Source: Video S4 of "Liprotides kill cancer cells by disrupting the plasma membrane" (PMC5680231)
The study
Liprotides are complexes of oleic acid and partly unfolded alpha-lactalbumin. The authors add them to cultured human cancer cells and test how they affect the cells, looking at the plasma membrane and at the role of extracellular calcium. Lip80 is the liprotide prepared at 80 °C.

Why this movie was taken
It is the calcium-free half of a pair; Video S5 is the same treatment with calcium. MCF7 breast carcinoma cells in medium without Ca2+ receive 52 µM lip80 (by oleic acid, as elsewhere in the paper) at time 0; the related figure legend gives 42 µM. Green is FM1-43, a dye that binds plasma membrane. Red is Hoechst-33258, a DNA dye that essentially does not cross an intact plasma membrane. Both dyes are in the medium before treatment. Single panel, widefield fluorescence time-lapse, 20x objective, one frame every 15 s; the printed clock (min:s) runs from 00:00 to 60:02. No scale bar.

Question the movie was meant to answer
Without extracellular calcium, do the green and red signals in the cells change after lip80 is added, and if so when and where?

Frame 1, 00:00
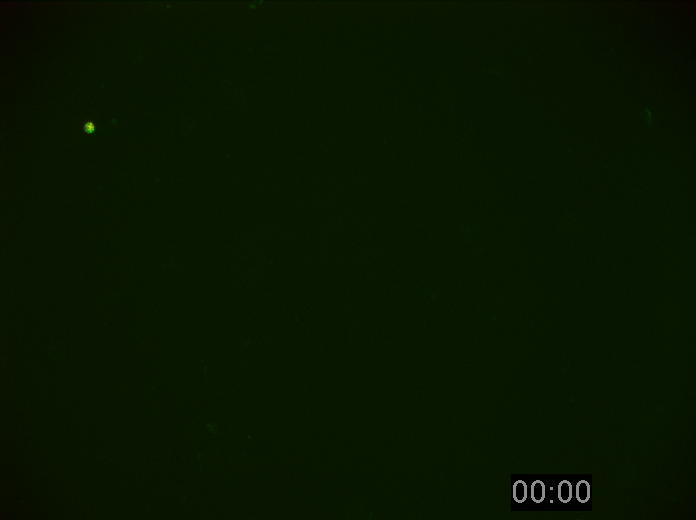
The cells are MCF7 breast carcinoma cells, each sealed by a plasma membrane that keeps the DNA out of reach of Hoechst-33258. FM1-43 fluoresces weakly in water and much more strongly once inserted in lipid; in an intact cell it normally stays in the outer leaflet, entering by endocytosis or, in quantity, through a breach that exposes internal membranes. Lip80 is a carrier: partly unfolded alpha-lactalbumin holds oleic acid, which can pass into membranes and, if enough accumulates, disturb bilayer packing. In other cells, calcium entering through a wound recruits annexins and drives vesicle fusion or shedding to reseal it. Without extracellular calcium that trigger is largely missing, so the experiment asks whether lip80 still alters the membrane, and whether DNA becomes accessible.

At time zero almost all cells seem to be intact. Only after strong brightening do faint discs and patches of FM1-43 appear, probably thinly stained cells, without visible Hoechst in their nuclei; the even glow is mostly dye in the medium. One small, compact body is bright for both dyes, so it is probably a cell that had died, with a condensed nucleus, before lip80 could act. It usefully shows that Hoechst can report accessible DNA here. The small FM1-43 specks are probably membrane debris or dye aggregates.

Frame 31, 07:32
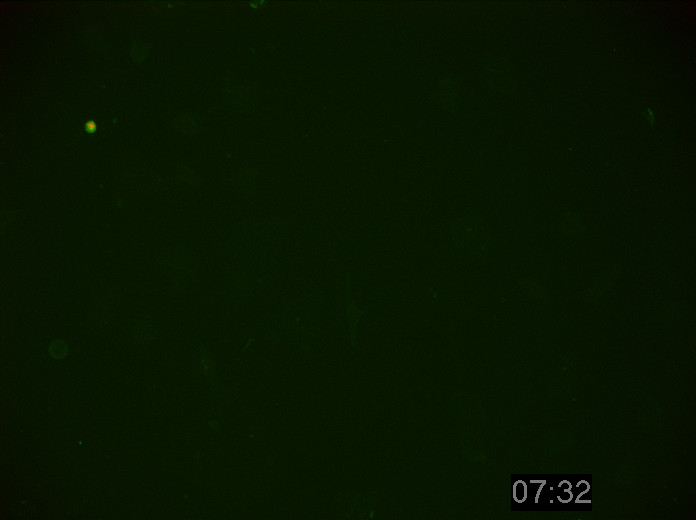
The cells' membranes are taking up more FM1-43, and a trace of Hoechst is just beginning to reach their DNA. From about two and a half to three minutes, spread, spindle-shaped and round cells gradually emerge across the field. Their contrast keeps rising although the surrounding glow dips and recovers, so this is not just a brighter field.

The dye was present beforehand, so the delayed gain fits lip80 changing the membrane: oleic acid entering the outer leaflet could loosen packing and add negative charge that attracts cationic FM1-43. Slow dye loading or endocytosis could contribute, and this movie has no untreated control. The gain is diffuse over whole cells, with bright lines where neighbours touch and a brighter rim on one round cell, rather than spreading from one visible wound site.

Hoechst is still barely detectable. Averaged over neighbouring frames, nuclei rise above their own cytoplasm from about 6 to 7 minutes, the spindle-shaped cell's among the first, but remain at about one percent of the already dead cell's brightness. The barrier is therefore nearly intact; this trace could be very small leaks or slow permeation of the dye.

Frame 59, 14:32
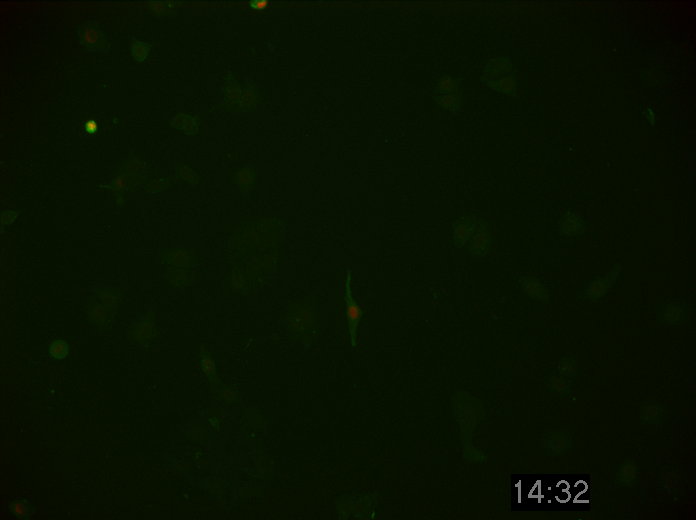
The cells' plasma membranes are now failing as barriers: the trace of Hoechst in most nuclei has become plain by 11 to 12 minutes, and a few cells have gone much further. FM1-43 began rising several minutes before Hoechst, so membrane disturbance precedes leakage of the DNA dye, as lip80 loading the bilayer with oleic acid would predict.

Two patterns appear. Most nuclei gain Hoechst slowly and weakly, probably through small or transient defects, although slow dye permeation cannot be excluded without an untreated control. A few cells change fast. A rounded cell at the upper edge of the field is the first, its nucleus filling between about 11 and 13 minutes. The central spindle-shaped cell follows: from about 12:45 its nucleus brightens severalfold within two minutes while FM1-43 roughly doubles through its body, suggesting a larger breach that exposes internal membranes. By 14:32 three more cells toward the left have Hoechst in part of their nuclei. Broad, flat colonies lag.

Several touching cells are also drawing apart, their stained contact lines giving way to dark gaps while their nuclei are still only weakly stained. Calcium-dependent cadherins may be releasing, or mildly injured cells may be contracting.

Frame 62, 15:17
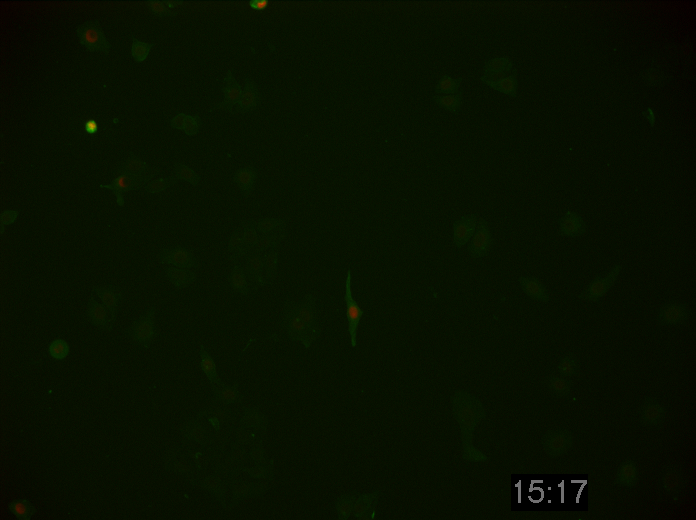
Hoechst entry is continuing in cells that have already become leaky, but no further cell starts to fail in these 45 seconds. The clearest gains are in three cells toward the left: two isolated ones, whose nuclear signal roughly doubles, and one at the edge of a small cluster, where it nearly triples. In the upper isolated cell and the cluster-edge cell, Hoechst spreads from a bright arc on one side of the nucleus. Strong DNA binding could hold the dye where it first arrives, so this may reflect entry through a localized breach, though uneven chromatin or focus could also produce an arc.

The spindle-shaped cell keeps its shape, and its nucleus gains about another quarter in Hoechst, so its breach was probably still open early in this interval, although dye already inside could also be binding. Most other nuclei stay weakly stained, and the broad colonies still lag, so susceptibility to lip80 remains uneven. FM1-43 changes little beyond the fluctuation of the background glow, except for small gains in the failing cells.

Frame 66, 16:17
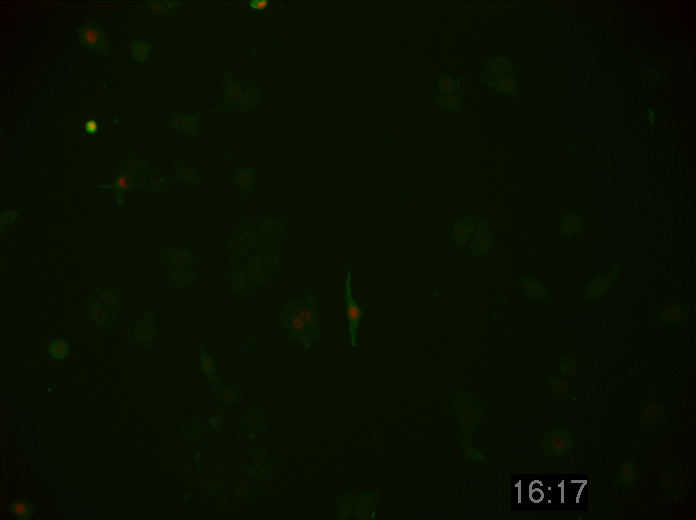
Abrupt permeabilization has resumed, in two further cells. Beside the spindle-shaped cell, a spread cell had two faintly stained nuclei; Hoechst rises in both from about 15:32, first as uneven patches, and fills most of each by 16:17. Two nuclei loading in step suggests one binucleate cell sharing a single breached membrane, although two tightly joined cells are possible. A separate rounded cell toward the lower right follows from about 15:45 to 16:02, its Hoechst still concentrated in part of the nucleus.

FM1-43 rises across both cells too, but remains well below that of the spindle-shaped cell. Their breaches are about three minutes younger, and the spindle-shaped cell was already brighter before it failed, as a thicker cell would be. The lower level therefore does not show that their breaches are smaller.

In the cluster-edge cell, the Hoechst arc has now widened across most of the nucleus, which favours dye advancing from one side over fixed chromatin unevenness. Nuclei in the broad colonies remain weakly stained, so failure is still cell by cell rather than synchronous.

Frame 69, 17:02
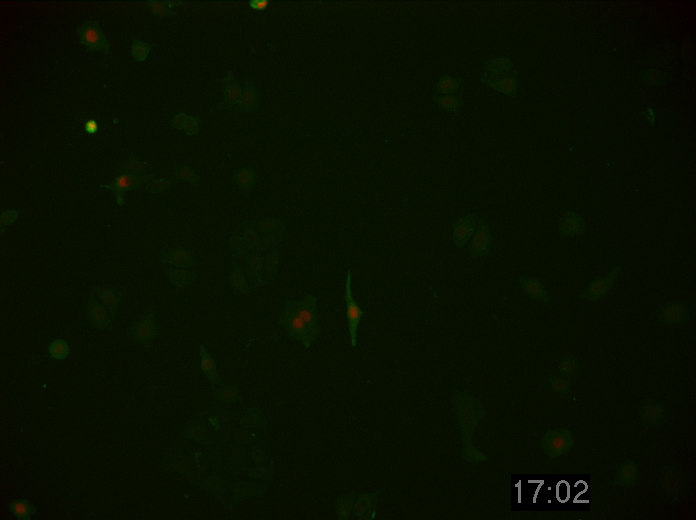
The newly breached cells are still loading Hoechst, and at the end of these 45 seconds another begins to fail: the nucleus of a slender cell just above the larger colony starts to brighten at about 16:47 to 17:02. In the binucleate-looking cell, the dye evens out across both nuclei together, which again fits one shared cytoplasm behind one leaky membrane. In the rounded cell toward the lower right, the nuclear signal strengthens and spreads from its initial patch, so its breach probably stayed open long enough for more dye to enter, although dye already inside could also be redistributing.

The binucleate cell is now about 90 seconds past the start of its rise. Over that time its nuclei have gained about as much Hoechst, and its body nearly as much FM1-43, as the spindle-shaped cell's did over its own first 90 seconds. Its lower FM1-43 level therefore fits a younger breach in a thinner cell, with no need for a smaller one.

The spindle-shaped cell's Hoechst has nearly levelled off, consistent with near-saturated binding or resealing. Most other nuclei, including those in the broad colonies, remain weakly stained.

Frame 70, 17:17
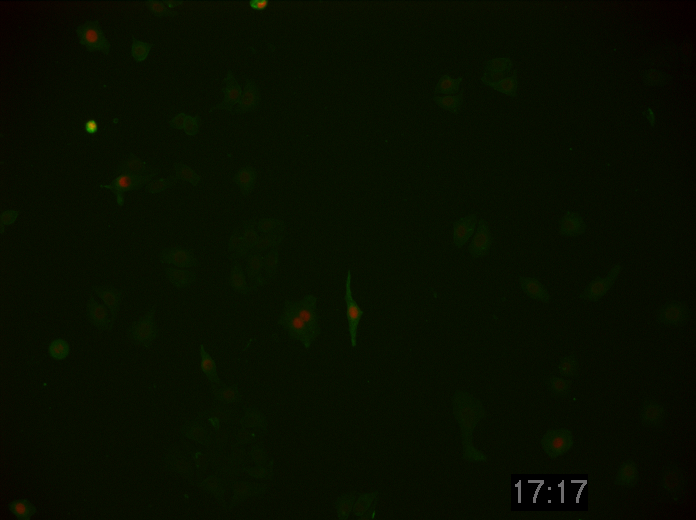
One further cell is visibly failing in these 15 seconds: the slender cell above the larger colony, whose nuclear Hoechst rises by about 40 percent. The two nuclei of the binucleate-looking cell gain a little more and remain matched, while the rounded cell toward the lower right is nearly steady. The small dip in FM1-43 is shared with the surrounding medium, so it does not indicate dye loss or membrane repair.

Otherwise no new abrupt rise is clear, although all the cells share the same medium and most nuclei are already faintly stained. Weak leakage therefore does not commit a cell to immediate large-scale breach. Each cell probably reaches that point at its own time, depending on how much oleic acid its membrane has accumulated and how much it tolerates, but the movie measures neither.

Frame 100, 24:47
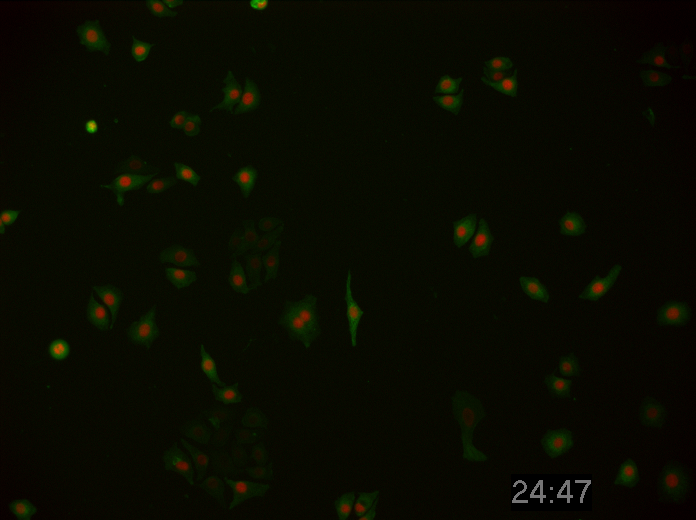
The membrane barrier has now failed in most cells outside the broad colonies, and Hoechst fills their nuclei while FM1-43 rises through their bodies; over the whole field, nearly three quarters of the nuclei are now clearly stained. Failures become frequent from about 17:30. Failure stays cell by cell: in several touching pairs one nucleus loads one to several minutes before its neighbour's, so each membrane probably crosses its own threshold. The weak early staining therefore looks like a prelude to larger breaches.

The colonies lag, but a few of their cells, mainly at the edges, stain clearly from about 22 minutes. Edge cells expose more membrane to lip80, while inner cells may be shielded or share a limited supply. Gaps now separate many colony cells, consistent with contraction or cadherin release without calcium.

FM1-43 keeps climbing in breached cells even after their Hoechst has levelled off, in the spindle-shaped cell as well as the binucleate-looking one. Internal membranes are probably still loading with dye, since DNA saturates first. Breached cells neither burst nor detach, and most keep their outlines. No cell clearly loses its staining, but that cannot rule out resealing.

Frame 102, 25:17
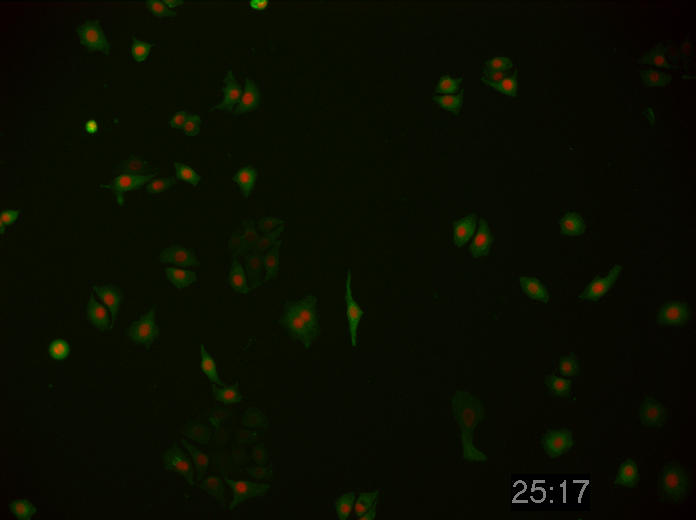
Membrane failure is continuing in many cells during these 30 seconds. Both dyes step up slightly across the whole field, including in the long-dead cell, but about fifteen nuclei gain Hoechst well beyond that shared step. They include a touching pair near the dead cell, several cells of the smaller colony, two lower cells of the larger colony and a few isolated cells on the right. Cells that breached earlier hold steady apart from the step, and the FM1-43 change is mostly shared, so it adds little.

Uneven susceptibility persists even without neighbours. The large, flat cell with a long tail, lying alone, still has only faint nuclear Hoechst, while most other isolated cells are strongly stained. Crowding therefore cannot be the whole reason some cells lag. A very spread cell may dilute the oleic acid it receives over more membrane, although its thinness and flattened nucleus would also make both dyes look dimmer.

Inner cells of the larger colony likewise remain weakly stained. The breached cells keep their outlines and attachments, so the membrane has become permeable without visible swelling or bursting; steady staining cannot show whether any breach has closed.

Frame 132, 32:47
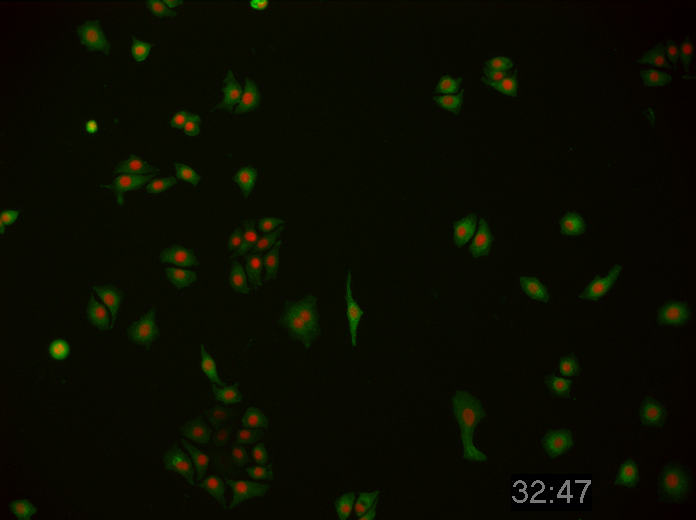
The lagging cells are now losing their membrane barrier too, so their delay was not lasting resistance. In the smaller colony, nearly all remaining nuclei fill with Hoechst between about 26 and 29 minutes, with FM1-43 rising through the cell bodies. Neighbours may fail close together because they received similar doses of oleic acid; spread of damage between them is possible but not shown.

The larger colony fails more gradually. Cells along its right margin stain clearly from about 29 minutes, then some further in, while a few central cells remain faint. This inward trend supports shielding or local depletion of lip80, although the smaller colony shows no clear edge-to-centre order.

The solitary tailed cell also gains both dyes, mostly by 29 minutes, so its earlier faintness was at least partly delayed permeabilization, not just thinness. Gaps between colony cells stand out more as the bodies stain, but the cells stay attached without visible bursting.

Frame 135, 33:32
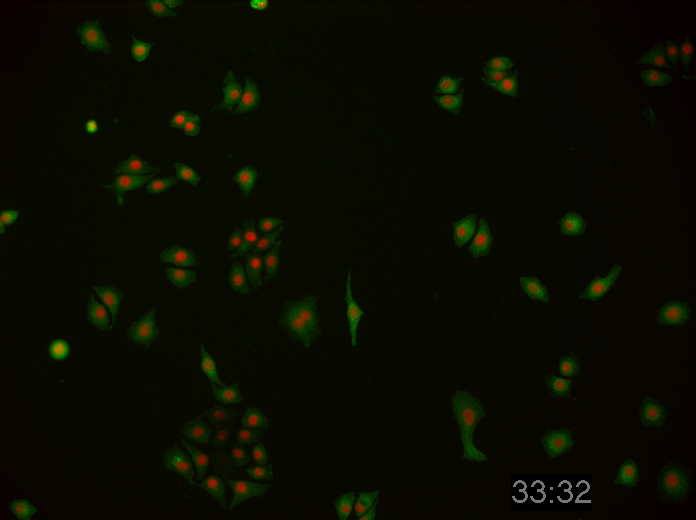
Most cells' Hoechst has levelled off, but two cells in the upper part of the larger colony are now failing plainly. Over these 45 seconds their nuclear Hoechst rises by more than half, to about half the level of their neighbours, and a third, deeper cell finishes filling. They load at a pace like that of many earlier breaches, so this is a late failure of the same kind rather than a slower sort of leak. It fits the roughly inward order seen earlier, although one of the two lies near the colony's upper edge. An adjacent central cell stays almost unstained.

Elsewhere, Hoechst is steady, as DNA-bound dye near equilibrium would be whether the membranes remain open or have closed. FM1-43 creeps up in nearly all cells relative to the medium, so the membranes have not stopped taking up dye. Few cells remain to fail, so the smaller number of new failures does not suggest that lip80's effect is wearing off. The breached cells keep their outlines, with no visible blebbing or detachment.

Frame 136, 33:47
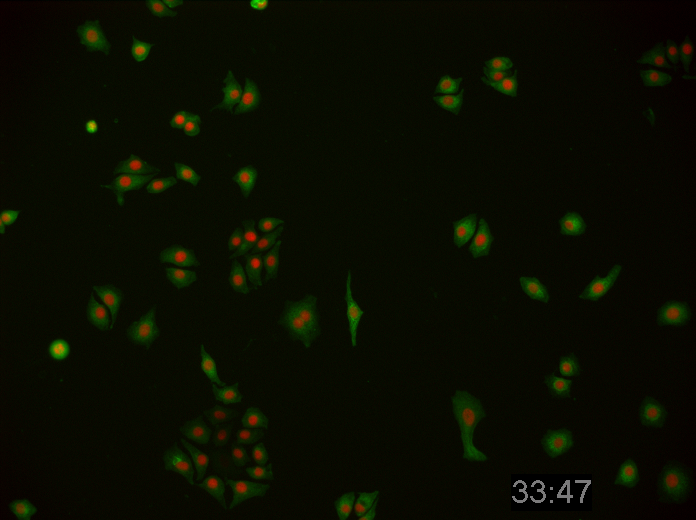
The two cells in the upper part of the larger colony are still failing: in these 15 seconds their nuclear Hoechst rises by about a seventh, well beyond the slight brightening shared by the whole field. Their central neighbour remains almost unstained. No other cell begins to fail, and the shared shift does not indicate dye loss or resealing.

The breached cells show where the dyes have gone. In many of them, FM1-43 is strongest around the nucleus and fades toward the thin margins. Dye reaching internal membranes such as the endoplasmic reticulum would give this pattern, although greater cell thickness there contributes in widefield. Hoechst stays confined to smooth, oval nuclei, with no visible fragmentation or new condensation. The DNA has therefore become accessible without obvious apoptotic nuclear change, which fits direct membrane permeabilization by lip80, though nuclear shape alone cannot establish how, or whether, these cells are dying.

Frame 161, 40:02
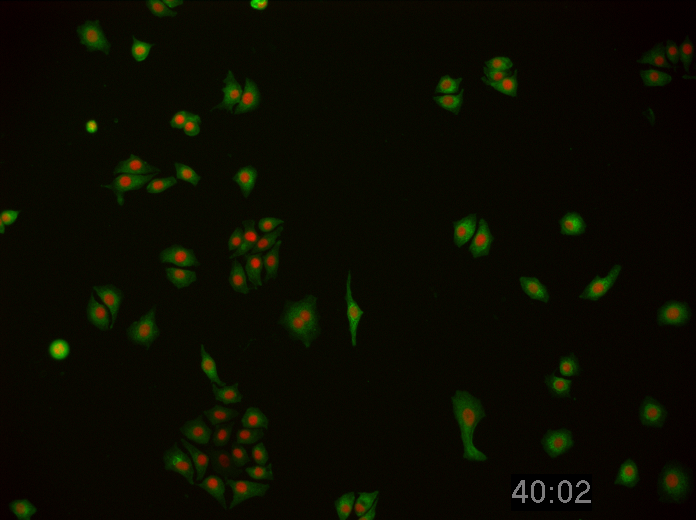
The last holdouts, inside the larger colony, are losing their membrane barrier, so even the best-sheltered cells were delayed rather than resistant. The two upper cells complete most of their Hoechst gain by about 36 minutes, with FM1-43 rising through their bodies. Their almost unstained neighbour then follows: from about 38 minutes its nuclear Hoechst roughly triples within two minutes, patchily at first, reaching about half its neighbours' level at 40:02, while its body has gained only a little FM1-43.

Failure thus reaches the innermost cell last, as shielding or local depletion of lip80 would predict, although intrinsically tougher cells could also be lagging. Its long faint phase followed by rapid filling repeats the course of the earlier cells. Either lip80 is still delivering oleic acid, or the load already in these membranes acts slowly.

Cells elsewhere hold their Hoechst, outlines and smooth nuclei, but their FM1-43 rises by about a fifth over these six minutes while the long-dead cell's does not. Already leaky cells are therefore still loading dye into membranes.

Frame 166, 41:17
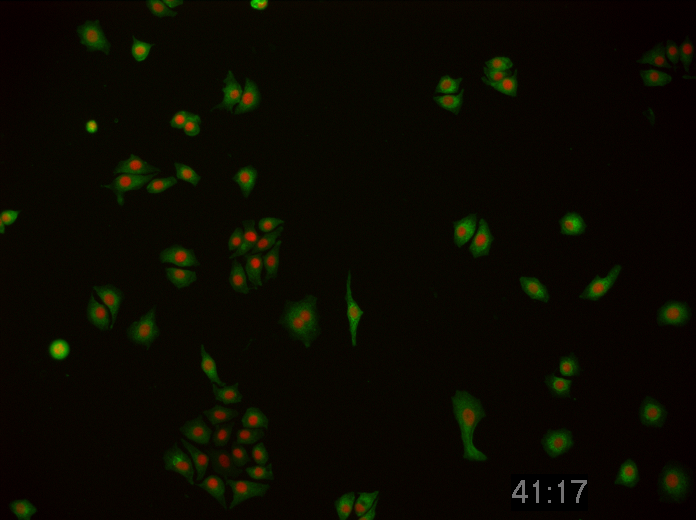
The innermost cell of the larger colony is still failing: its nuclear Hoechst rises by about 40 percent in these 75 seconds, although the whole field dims slightly, and it reaches about two thirds of its neighbours' level. Its body gains a little FM1-43. The membrane has therefore gone well beyond the trace leakage it showed before 38 minutes, and it is filling at a pace similar to that of other late cells.

No other cell begins to fail. Practically every recognizable cell now has a Hoechst-stained nucleus, leaving almost no intact cells in which a new failure could be detected, so the lack of new failures says little about whether lip80 remains active. The slight dimming of both dyes is shared across the field, the long-dead cell included, and does not indicate repair or dye loss. The colony gaps do not visibly widen, so the cells show no further separation.

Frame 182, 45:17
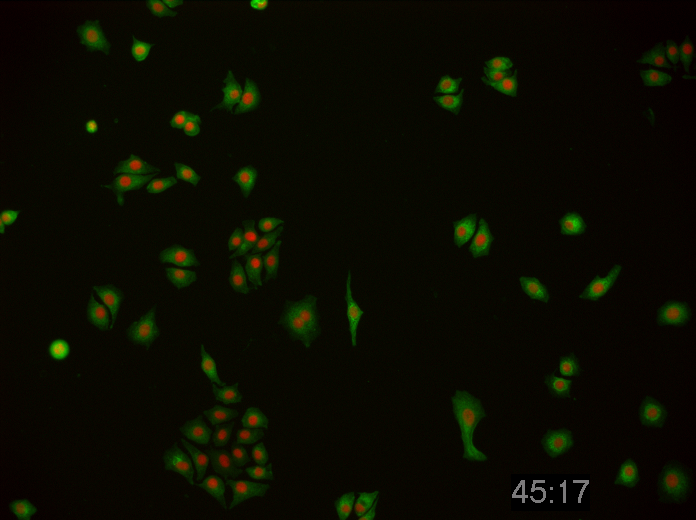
The innermost cell of the larger colony completes its Hoechst filling: over these four minutes its nucleus rises by half to match its neighbours. The last holdout has therefore become as accessible to the DNA dye as cells that failed much earlier. Its body lags, with FM1-43 rising by about half but still below its neighbours'.

The lag of the body behind the nucleus fits dye supply and binding. DNA can concentrate Hoechst and saturate within minutes, whereas internal membranes probably take up FM1-43 much longer. The FM1-43 glow of the medium has also fallen to about a third of its starting level, so a late cell may be loading from depleted medium. Less oleic acid in this sheltered membrane could also contribute.

Elsewhere Hoechst is nearly level, but FM1-43 gains about a tenth in cell bodies, while the long-dead cell barely changes. The leaky cells are thus still accumulating membrane dye. They keep their outlines and attachments, with no blebbing or nuclear fragmentation.

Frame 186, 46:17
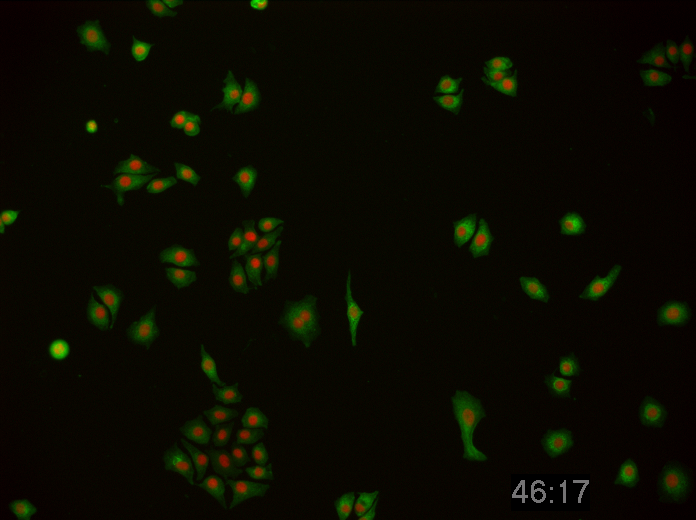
The cells show no new membrane failure in this minute. The innermost cell of the larger colony now matches its neighbours in nuclear Hoechst, and any further FM1-43 gain in its body is small over so short a time. Both dyes brighten briefly and fall back across all cells together, which indicates neither dye entry nor resealing.

In the smaller colony, whose cells mostly became leaky within a few minutes of each other, one nucleus stays clearly brighter with Hoechst than its neighbours, and those on the right stay dimmer. Because these differences are no longer evening out, they probably reflect how much DNA each nucleus holds, how compact it is or how thick the nucleus is, rather than how long its membrane has leaked. Lasting differences in permeability remain possible. Final Hoechst brightness is therefore a poor measure of how badly lip80 damaged a cell; the time at which its signal rose tells more.

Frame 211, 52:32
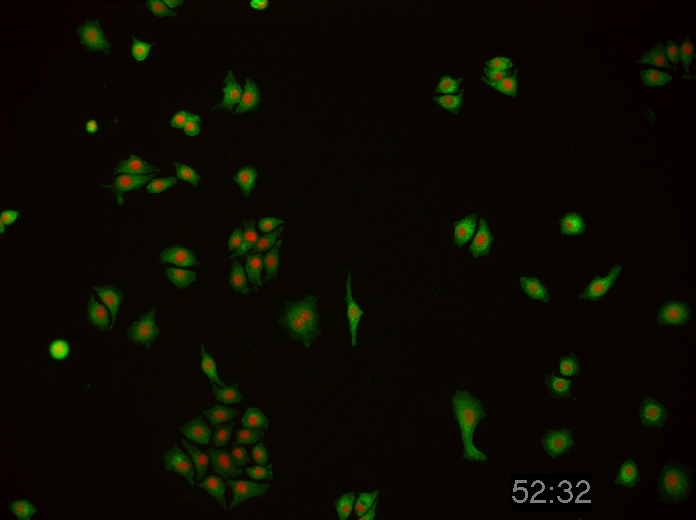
The permeabilized cells have not settled: Hoechst is nearly level and no further barrier fails, yet over these six minutes FM1-43 rises by about a sixth in cell bodies generally, and by about half in the innermost cell of the larger colony. The long-dead cell's FM1-43 does not rise, so this is not a brighter field. Dye is probably still partitioning into internal membranes through a leaky plasma membrane; oleic acid changing those membranes so that they bind more dye is also possible.

The gain says something about the damage. Lip80 has let dyes through without visibly dissolving the cells: FM1-43 increasingly stains whole bodies and the perinuclear region, and DNA stays inside smooth nuclei. A detergent-like loss of membrane lipid should have removed FM1-43 staining, so defects in a bilayer that largely persists fit better.

The cells also look immobile. Long processes, such as those of the spindle-shaped and tailed cells, neither extend nor retract, and the colony gaps stay fixed. Loss of ion gradients and ATP through leaky membranes could have stopped cytoskeletal activity, but without untreated cells this remains a guess.

